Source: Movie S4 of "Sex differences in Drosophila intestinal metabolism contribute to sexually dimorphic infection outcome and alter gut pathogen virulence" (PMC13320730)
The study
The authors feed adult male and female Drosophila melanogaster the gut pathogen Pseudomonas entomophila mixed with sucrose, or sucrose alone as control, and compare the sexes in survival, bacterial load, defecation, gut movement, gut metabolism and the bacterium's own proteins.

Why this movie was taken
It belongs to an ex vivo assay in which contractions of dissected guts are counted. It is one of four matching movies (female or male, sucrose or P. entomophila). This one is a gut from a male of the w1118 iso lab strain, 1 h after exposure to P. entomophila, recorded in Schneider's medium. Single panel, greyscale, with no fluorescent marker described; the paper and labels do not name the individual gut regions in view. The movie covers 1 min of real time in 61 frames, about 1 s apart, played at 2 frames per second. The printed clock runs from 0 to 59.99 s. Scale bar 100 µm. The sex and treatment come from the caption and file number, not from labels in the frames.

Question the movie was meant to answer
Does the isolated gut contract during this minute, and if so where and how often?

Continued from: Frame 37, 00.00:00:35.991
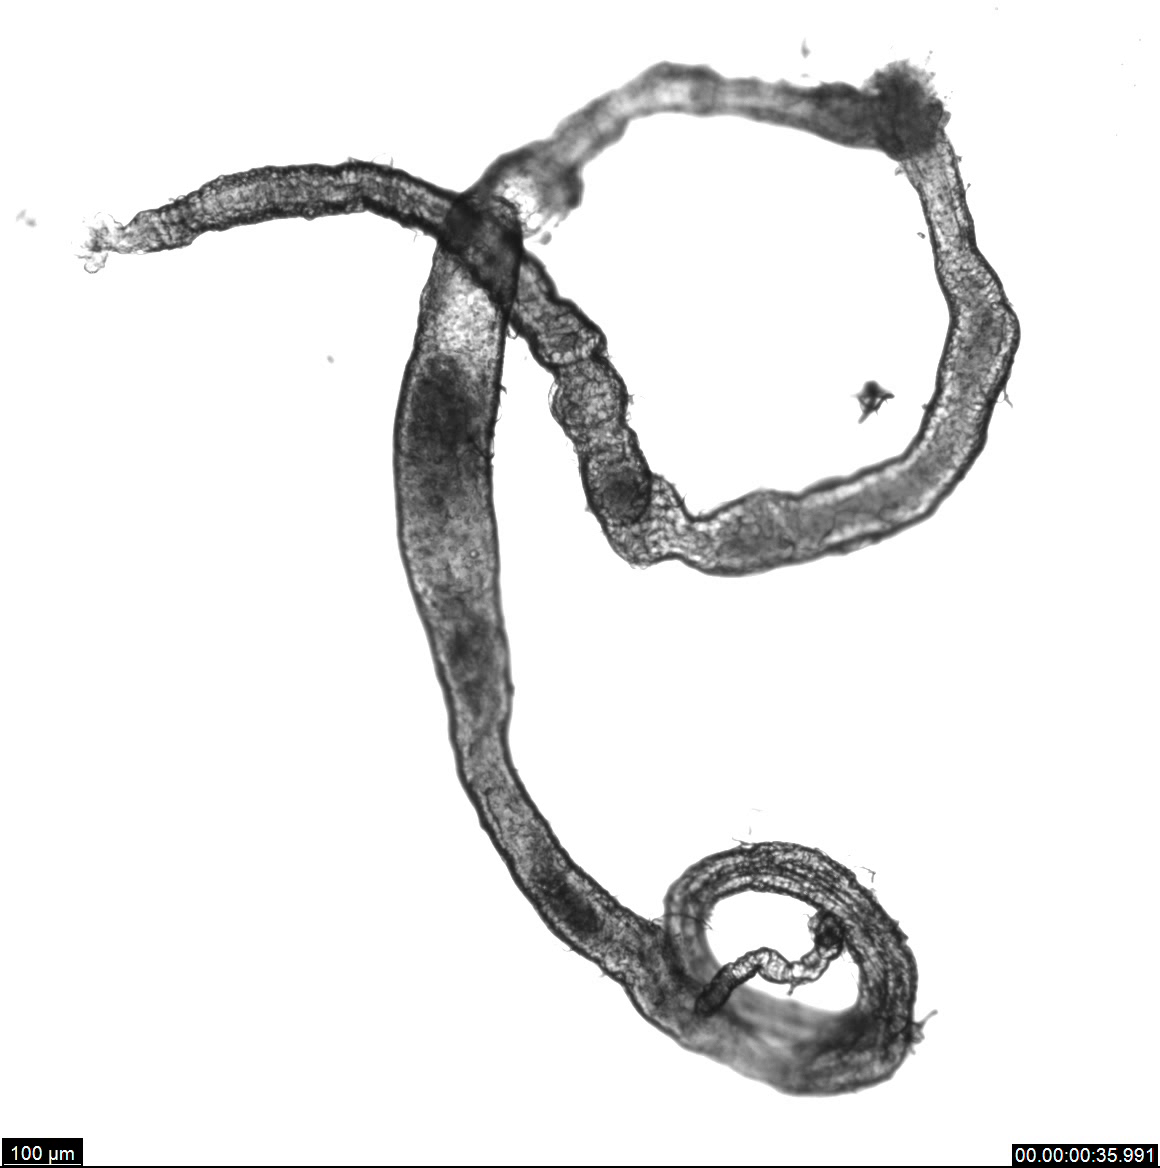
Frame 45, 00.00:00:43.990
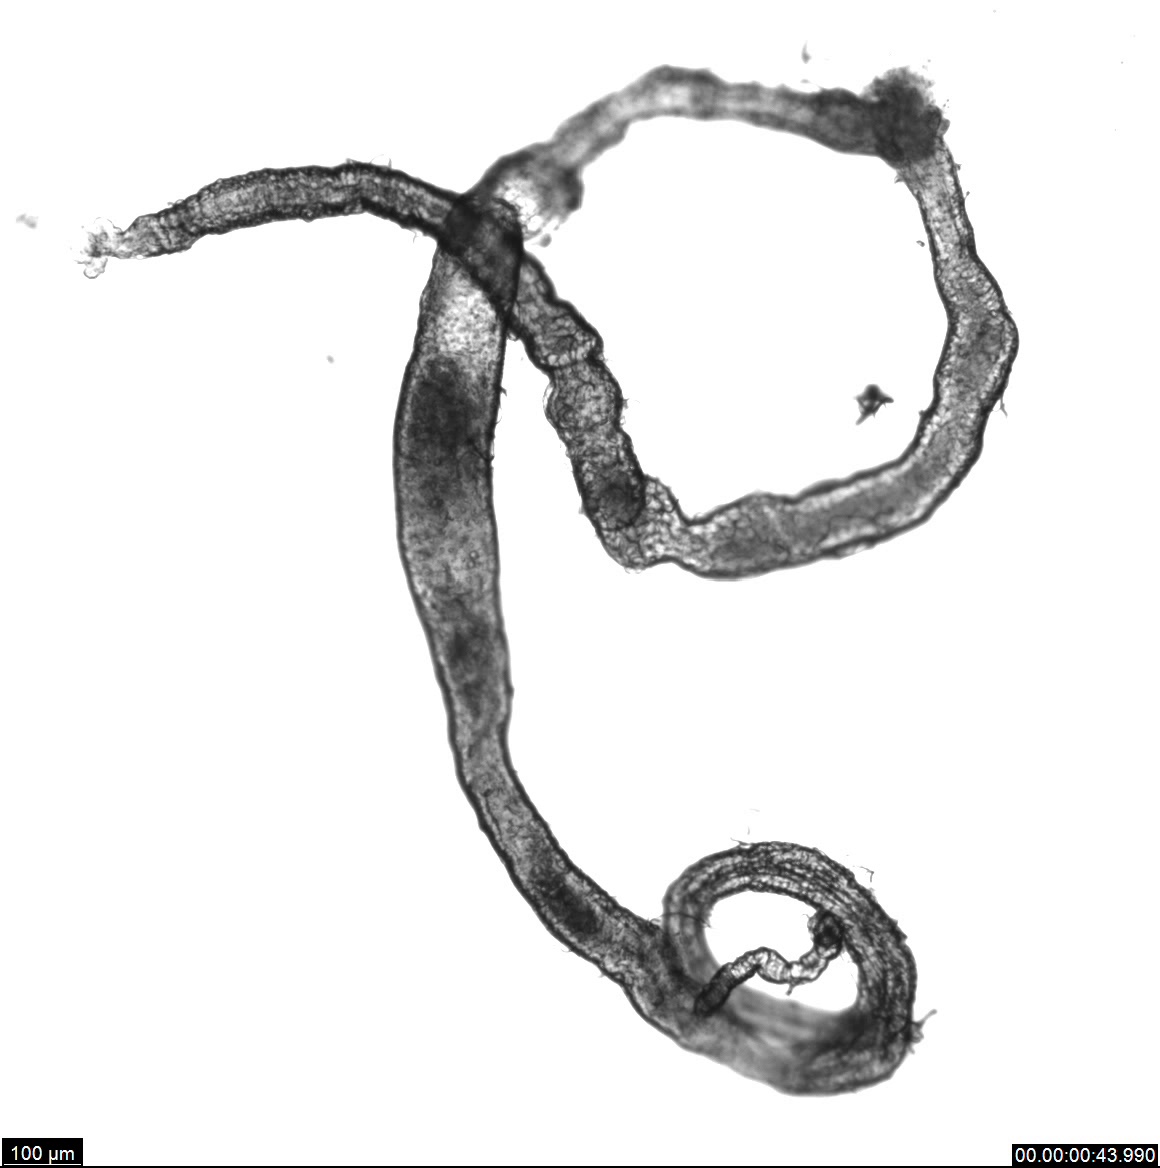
The outer loop rests for several seconds and then contracts again, more weakly, so its circular muscle fires repeatedly without input from the brain. The wall is smooth at about 41 s. At 42 s a slight narrowing appears on the lower-bend side, and by 43 s both walls are drawn in below the rounded bulge, by only about 4% against 11% at 20 s. The narrowing seems to start at the other side of the usual site from the 32 s squeeze, so excitation need not always begin at one point or spread one way. Loop onsets so far fall at about 6, 20, 27, 32 and 42 to 43 s. Gaps of 5 to 14 s suggest a locally excitable patch of muscle rather than a regular pacemaker.

The bulge looks more rounded while the waist is tight, so some fluid is probably pushed into it, but no contents can be followed. The beads had shifted slightly toward the broad segment by about 40 s, before this squeeze, so the loop's pinch did not pull them there; weak local shortening or drift could have. The broad segment's dense contents stay where they were.

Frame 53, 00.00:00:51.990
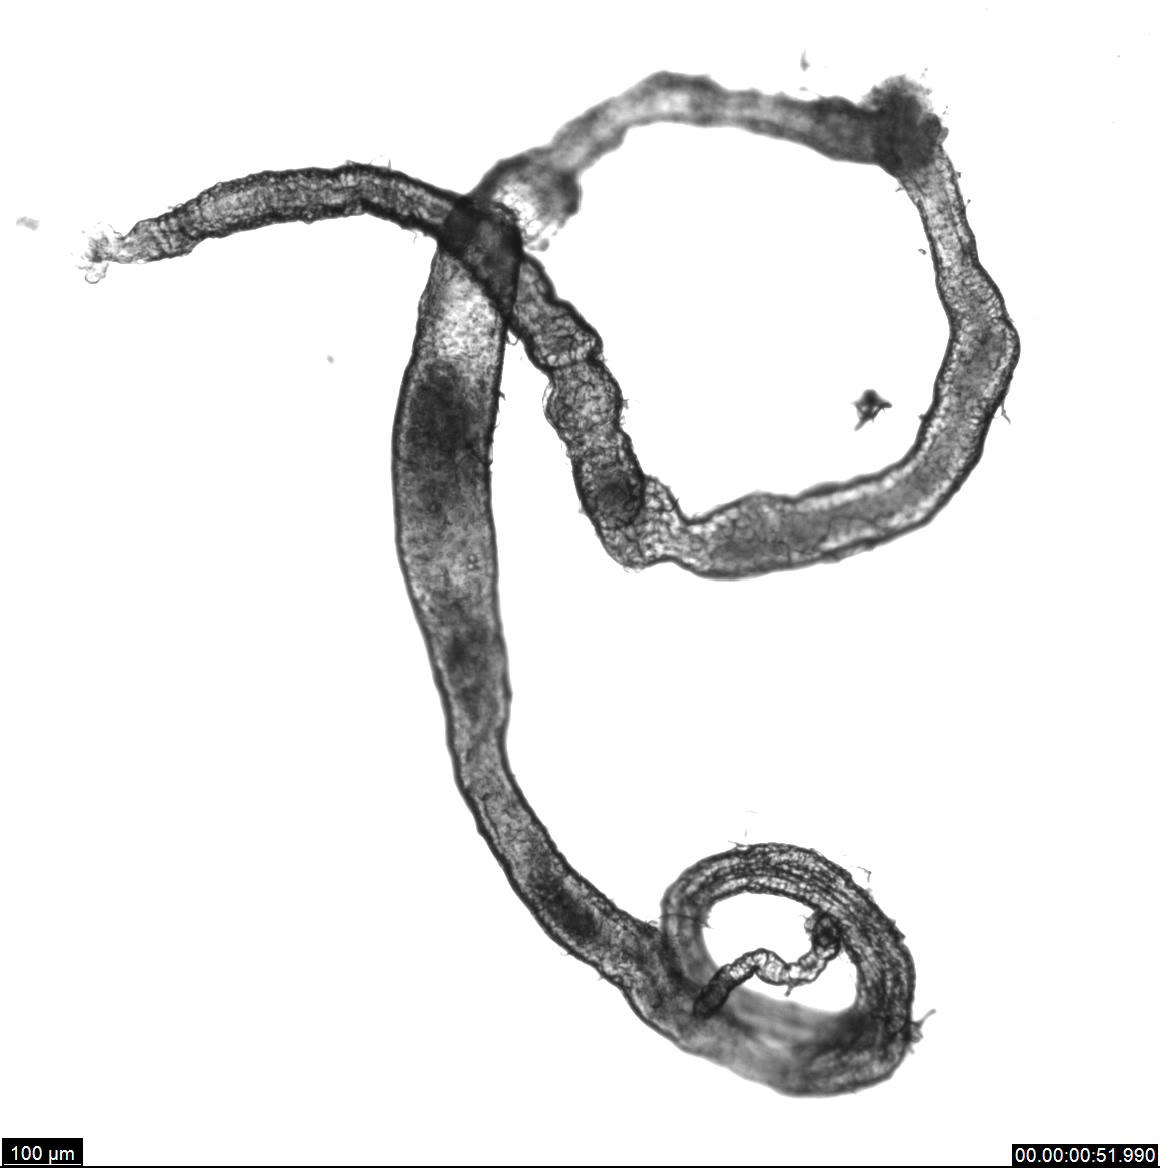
The outer loop's circular muscle relaxes and then fires again within about 5 s, the shortest gap so far. The waist below the bulge is nearly open by 46 s. At 47 s both walls draw in again at the same site, and by 48 s the narrowing is up to about 8% and reaches toward the lower bend. It opens by about 51 s. This is deeper than the squeeze at 43 s, so it is a contraction in its own right rather than a weak echo of it, and the patch recovers its excitability within a few seconds.

The thin arm that closes the loop, with its dark clump of tissue, shifts about 12 µm toward the loop's interior without narrowing. The loose particle inside moves roughly 8 µm the same way, so flow or passive settling explains this better than muscle pulling. The free arm has almost stopped creeping, which fits a dissected tube settling toward its resting shape. The beads keep their waists, and the dense contents stay in the broad segment, so there is still no sign of transport.

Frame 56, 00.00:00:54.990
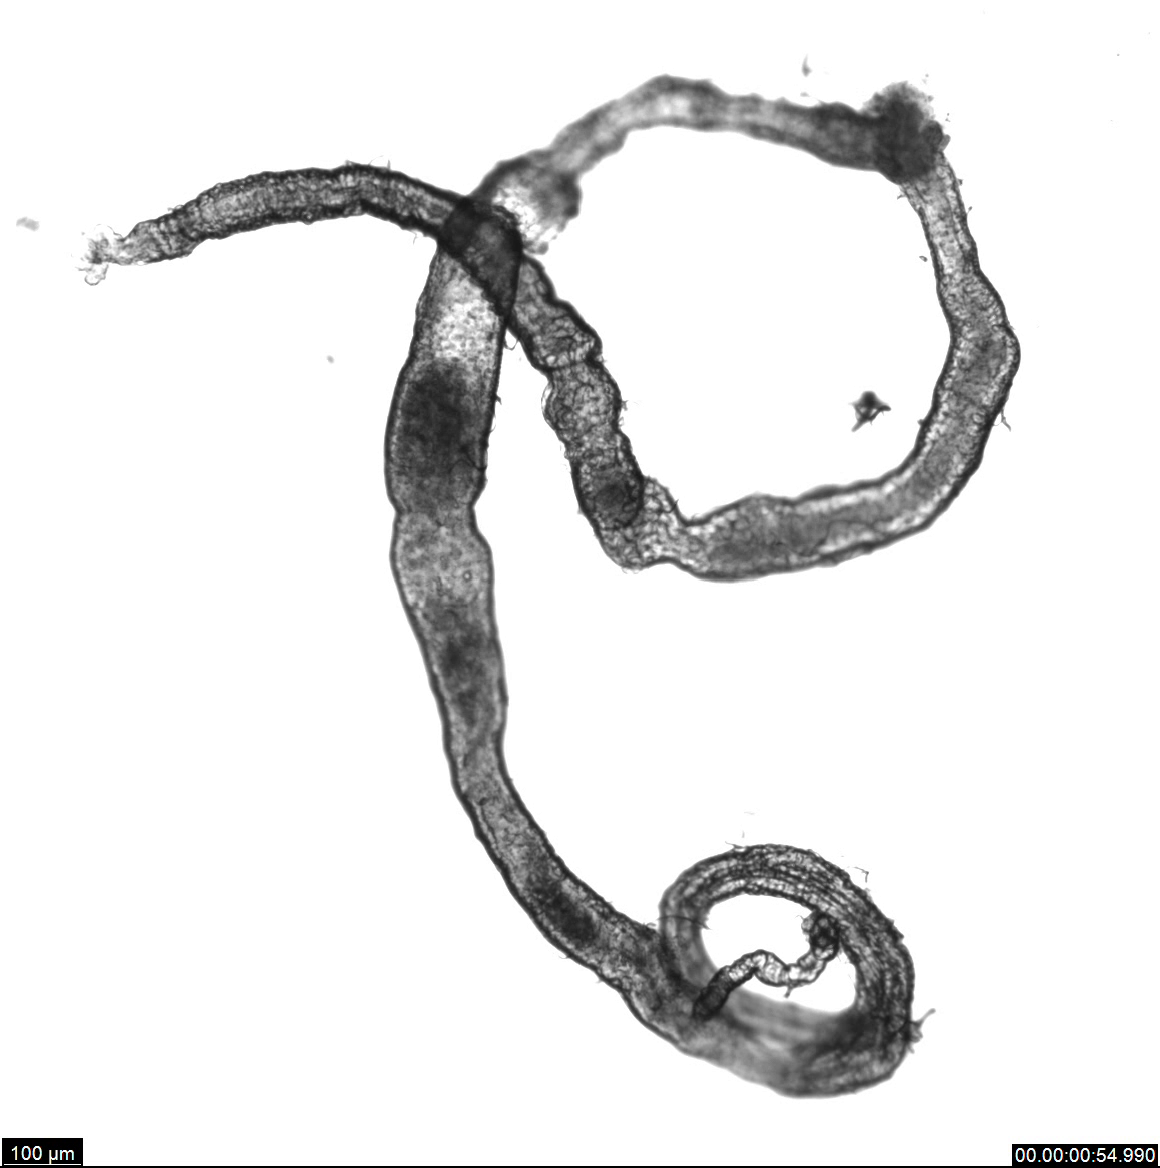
The broad, content-filled segment contracts a second time, now at the opposite border of its contents. Its squeeze at 25 s lay above the densest material; its walls are smooth again at about 54 s, and by 55 s both are drawn in at the lower edge of that material, narrowing the tube there by roughly a fifth. Paired indentation within about a second points to circular muscle firing in one ring, and the lumen stays open. The segment also shifts sideways around the waist, so longitudinal fibres may be shortening too, or the squeeze may simply bend the tube.

The waist sets the dense contents off more sharply, and small specks just beyond it move away from it, so the squeeze probably displaces material locally and helps mixing. Whether it will relax or travel is not yet visible.

The outer loop has been open since about 51 s and the beads keep their waists, so this squeeze arises separately from the loop's. The broad segment therefore has more than one site that can contract.

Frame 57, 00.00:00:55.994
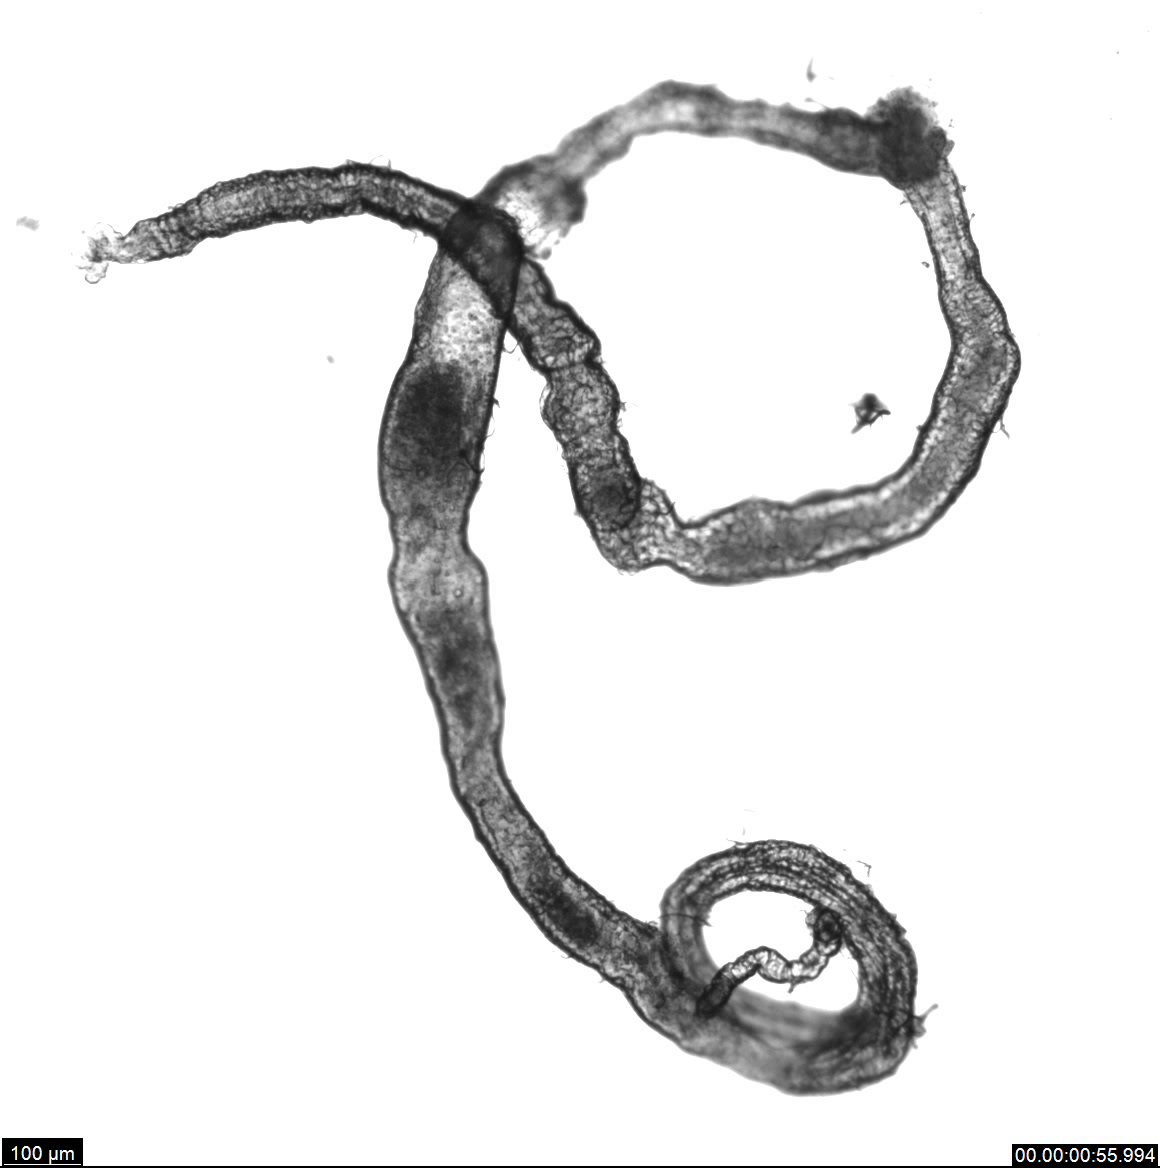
The squeeze in the broad segment now travels, as the loop's did at about 32 s, and this is the deepest contraction so far, narrowing the tube by about 24%. Within 1 s its tightest point moves roughly 40 µm away from the densest contents and toward the coil, while a fine thread on the wall beside those contents shifts only a few micrometres. The ring is therefore not simply being carried along by the tube; circular fibres further along are being recruited in turn, probably as excitation spreads between neighbouring muscle fibres or along local nerves. The original site is still narrowed, so the contraction is lengthening as its front advances, before the rear relaxes. The coil is jerked several micrometres toward the segment in the same second, so the tube may be shortening as well, though bending would also pull it.

A small round body ahead of the waist moves the same way by about 20 µm, so the wave seems to push some fluid contents. The upper edge of the dense mass stays almost in place, so bulk transport is not shown. The outer loop does not squeeze. Which end is anterior remains uncertain, so I cannot call this movement forward or backward.

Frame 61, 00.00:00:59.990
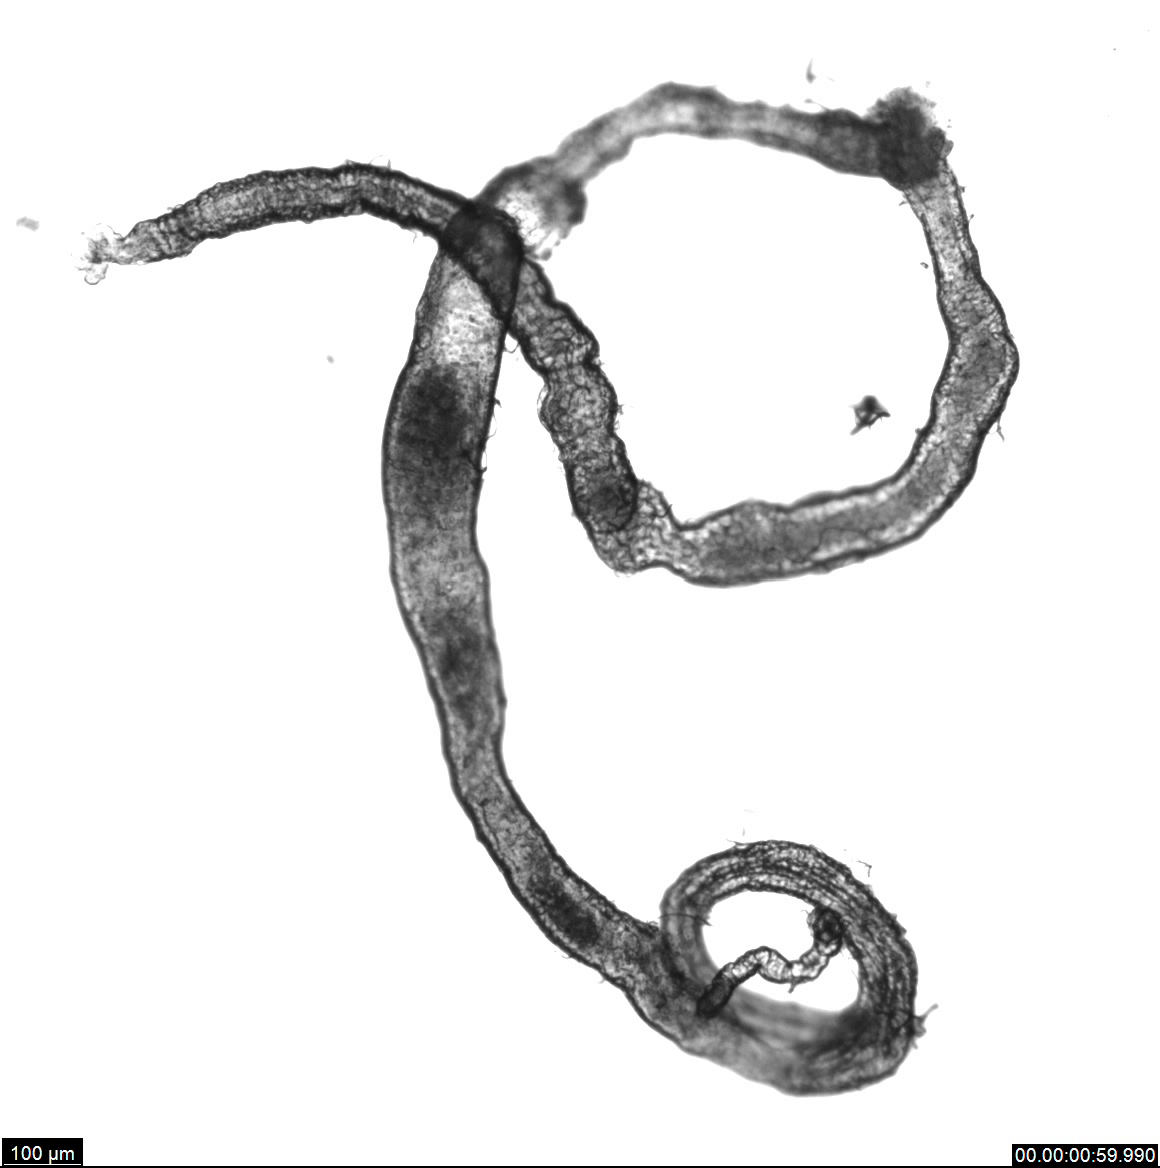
The broad segment's circular muscle relaxes slowly, so its moving squeeze dies out after a short run instead of becoming a full peristaltic wave. The waist narrows the tube by about 24% at 56 s, 20% at 57 s and still 13% at 60 s, so relaxation takes far longer than the roughly 1 s onset and is unfinished when the movie ends. No narrowing appears further toward the coil; excitation probably failed to recruit the next fibres.

Meanwhile the outer loop contracts again. Below the bulge its walls draw in at 58 s by about 7%, the narrow part shifts toward the bulge at 59 s, and it is easing at 60 s. The loop had rested since about 51 s, so its firing stays irregular.

As the broad segment's lumen reopens, the dense contents lose their sharp lower border and grade into the paler region beyond. This fits slight mixing or simple re-spreading, while the main mass stays in place. Over the minute, this isolated gut makes about seven squeezes that start in the loop and two in the broad segment, without visible bulk transport. This gut alone cannot show whether infection or sex set that rate.

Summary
Circular and longitudinal visceral muscle wraps the gut epithelium and can contract without the brain; local nerves, gut peptides and luminal contents may still tune it in this dissected tube. The most active place was one patch of the outer loop, below a rounded bulge. A squeeze there was relaxing as the movie began, and new ones started at about 6, 20, 27, 32, 43, 47 and 58 s. Each narrowed the tube by roughly 4 to 11% and, except for the last, which was still easing at the end, opened within about 3 to 5 s. At 31 to 33 s the narrowing travelled about 60 µm toward the lower bend. The broad, content-filled segment contracted twice: at 24 to 25 s above its dense contents, relaxing by about 31 s, and at 55 s at their lower edge. Within another second the tightest point of that second squeeze moved roughly 40 µm toward the coil and narrowed the tube by about 24%; it was still 13% narrowed at 60 s. The contents were probably stirred locally, but the main mass stayed in place. The free arm bent slowly without narrowing, which fits passive settling at least as well as muscle. The beaded stretch and coil showed no clear contraction. These ring-like squeezes are circular-muscle events, unlike the longitudinal spasms described after ingestion of other bacteria (PMC6138423).

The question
Yes: this isolated gut contracts, with about nine contractions starting in the minute. Seven arise near one site in the outer loop (about 6, 20, 27, 32, 43, 47 and 58 s; the one at 43 s is weak) and two in the broad segment (24 to 25 s and 55 s). The waist already opening at 0 s, a faint indentation at 12 s, and the bending and drift are not counted. The movie answers "whether" clearly, and "where" by position only, since the gut regions are not identified. It answers "how often" for this gut: loop squeezes come 4 to 15 s apart without a regular rhythm. A stricter threshold would drop the weakest, and contractions in overlapping or blurred parts could be missed. One gut cannot show an effect of infection or sex.

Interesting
1. The outer loop squeezed about seven times near the same site at irregular intervals, and the narrowing did not always start on the same side. A locally excitable patch of muscle, or a local nerve input, could trigger it. I am confident of the repetition, but not of the trigger; longer recordings with muscle GCaMP, with and without nerve silencing, would test it.

2. The broad segment's two squeezes began at opposite borders of the dense contents, and the second travelled briefly and died out. Stretch or chemical sensing at those borders may start them, and weak coupling between fibres may stop them. I am fairly sure of the travel, but the link to contents is a guess from two events. Filling guts with inert or bacterial material while imaging muscle calcium could separate these causes.

3. The beads kept their waists all minute while other regions contracted and relaxed. The gut of a sucrose-fed male (Movie S3) keeps a similar crumpled stretch, so infection need not explain them. Their muscle may hold steady tone, or the waists may be fixed folds; calcium-free medium or a muscle relaxant should open waists held by tone but leave folds.

